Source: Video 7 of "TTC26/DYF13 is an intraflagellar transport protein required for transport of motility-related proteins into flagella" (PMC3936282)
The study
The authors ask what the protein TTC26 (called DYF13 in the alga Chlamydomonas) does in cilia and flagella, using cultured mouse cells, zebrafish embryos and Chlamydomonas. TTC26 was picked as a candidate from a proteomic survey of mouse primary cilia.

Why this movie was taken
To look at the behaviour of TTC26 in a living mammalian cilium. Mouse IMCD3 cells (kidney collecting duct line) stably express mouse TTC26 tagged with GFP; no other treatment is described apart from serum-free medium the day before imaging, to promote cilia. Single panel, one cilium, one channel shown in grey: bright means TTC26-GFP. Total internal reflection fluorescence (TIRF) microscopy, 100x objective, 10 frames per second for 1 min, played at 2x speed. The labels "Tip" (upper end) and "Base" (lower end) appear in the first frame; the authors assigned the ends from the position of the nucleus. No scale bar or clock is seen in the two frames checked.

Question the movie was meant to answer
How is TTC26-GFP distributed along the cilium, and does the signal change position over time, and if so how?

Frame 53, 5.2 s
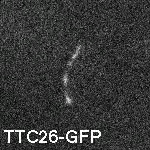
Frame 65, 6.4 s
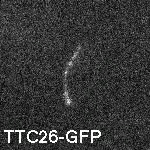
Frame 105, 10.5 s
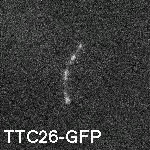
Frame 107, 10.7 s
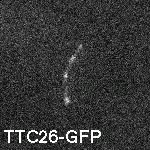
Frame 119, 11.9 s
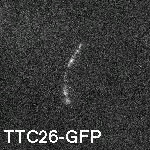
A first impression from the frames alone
Outbound TTC26 runs become visible only at or beyond mid-cilium; none can be traced out of the basal pool. Frames and notes: every tipward run that can be followed first appears just below the bend, at it or above it (5.2, 12.0, 15.7, 16.8, 30.0, 34.0 and 42.0 s). Return runs are followed through the same proximal stretch (24.2 to 27, 32 to 33.2, 42.8 to 44.4 s), so distance from the glass alone does not explain the asymmetry. Established knowledge: anterograde IFT trains are assembled at the base and should cross this stretch. Inference: outbound TTC26 may leave the base on small, dim trains that merge at the bend; TTC26 may join trains part-way; or returning trains may turn round there and be re-exported. Other work in C. elegans links DYF-13 to the kinesin that builds the distal segment, so a mid-cilium change in how TTC26 is carried is worth considering, although this movie shows no motor. The proximal signal is noisy and the number of runs is small.

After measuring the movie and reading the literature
Return traffic dominates near the cilium base
In one mouse-cell cilium, returning trains of the transport protein TTC26 are far easier to follow near the base than outgoing ones, but a few outgoing trains can be followed from near the base, and the cause is untested.

The tests that would decide the cause cannot be run here: there is one TTC26 cilium, one colour and no bleaching. What follows is a description of that cilium.

IFT trains are thought to form at the cilium base, run to the tip and return. The first reader saw outbound TTC26 runs begin only at mid-cilium. Two checks went against that wording. When the 14 strongest outbound tracks at 34-46 px are traced back, 4-5 of 14 reach toward the base better than chance allows (1.4 expected), and faint base-origin lines are visible in the kymograph. And there is no step at the bend: return dominance extends from the base to about 40 px of 62, with no proximal-to-middle change (p 0.73); the balance shifts only beyond that (distal minus proximal p 0.033).

A narrower finding survives. Near the base, return trains are much easier to follow than outbound ones: 2 outbound against 8 return distinct runs at 8-26 px, reversing to 6 against 2 at 40-58 px. Signals 8 px apart in the proximal part are correlated in the return direction only, in 7 of 8 time blocks. With frame noise cancelled, proximal outbound energy is about half of return energy, not zero. Both directions share the same pixels, so depth or bend alone is unlikely, and bleaching has the wrong sign. Artificial outbound trains of good brightness are recovered, dim ones may hide.

The IFT88 cilium lacks the return dominance (energy ratio 1.8; 4 against 1 runs). But it too shifts toward outbound from base to tip (p 0.038), and its outbound tracks trace back to the base no better (2-3 of 13). So a TTC26-specific property is not shown.

Dim or poorly bunched outbound trains are the simplest account. Turn-round of returning trains, attractive at 5.3 and 41.8 s, is not above chance over 14 tracks. Late loading is not excluded but is weakened by the 4-5 traceable tracks. The OSM-3 link is unsupported here: the authors argue against motor activation in Chlamydomonas, and Kif17 is dispensable in mouse olfactory cilia.

Figure 4A plots this very kymograph; the passages read report speeds and bidirectionality only. Worm studies show single-motor reversals and docking to moving trains. I found no report of this asymmetry, but with one cilium it is a modest lead; the authors' other 36 TTC26 cilia would test it.

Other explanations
A) Peculiarity of this cilium or minute, chance, or overexpression: about 25%. One cilium shown of the 37 the authors measured; few trains.
b) Turn-round of returning trains, about 10%. For: single V shapes at 5.3 and 41.8 s (percentile 0.98-0.99). Against: over 14 outbound tracks (two seeds were the same train) p 0.26 for reversal at 24 px and 0.06 at 28 px; at 16-20 px the score is below chance; the 5.3 s return run also continues to the base. Came out against.
c) TTC26 loads onto moving trains part-way, about 7%. For: IFT88 outbound tracks begun at 10-22 px can be followed to 44 px (p 0.0003), TTC26 ones not shown to (p 0.14). Against: 4-5 of 14 TTC26 tracks reach toward the base; IFT88 tracing back is no better (2-3 of 13); no step at the bend.
d) Illumination depth, bend or dim stretch alone, under 5%: both directions share the same pixels. Trains on different sides of the axoneme at different heights remain possible.
e) Bleaching: wrong sign (would dim old return trains).
f) Noise or method bias, under 5%: shuffles, injection, IFT88 gives the opposite balance.

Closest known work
Nearest: PMC3936282 (opened, passages): same movie and kymograph; left as new is only the measured return dominance in the proximal and middle part of this one cilium.
PMC3736543 (opened, passages): IMCD3 IFT88 trains processive from end to end, assembly state kept; other IFT-B protein.
PMC5331336 (opened, passages): single C. elegans IFT-dynein switches direction all along the cilium (89% outbound-to-return); motors, not trains.
PMC11043347 (opened, passages): OSM-3 and tubulin dock on already moving trains in the worm's proximal cilium; same late-loading kind, not DYF-13.
PMC5662288 (opened, passages): Chlamydomonas IFT27, outbound pauses and reversals before the tip very rare; one outbound train splits into about 2.4 return trains, which would predict brighter outbound trains.
PMC4284812 (opened, passages): mouse olfactory cilia, Kif17 dispensable for distal IFT; no TTC26.
PMC5451262 (opened, passages): IMCD3 IFT88-YFP assembled at the base and entering as trains.
PMC4171540 and PMC4207615 (opened, passages): IMCD3 IFT speeds; mouse Ttc26 mutant; no such asymmetry in the passages.
Zhang 2021 PNAS turnarounds: seen only as a reference, not opened.

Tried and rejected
First centreline failed for frames 1-25 because of labels; replaced, quantification from frame 27. A check energies contained noise and were redone. Train counts of a check included duplicates; recounted. The event average of a check, which suggested onset at 22-26 px, had one duplicated seed; with duplicates removed 4-5 of 14 tracks reach toward the base, so the sharp-onset reading was dropped. The 8-of-8 block statement was an error; it is 7 of 8. Reversal test negative. IFT88 proximal covariance was also mostly not significant in either direction (12-28 px, p 0.13-0.77), so the contrast between the two proteins is weaker than the energy ratio suggests. Movies 9-12 were not opened: other organism and proteins.

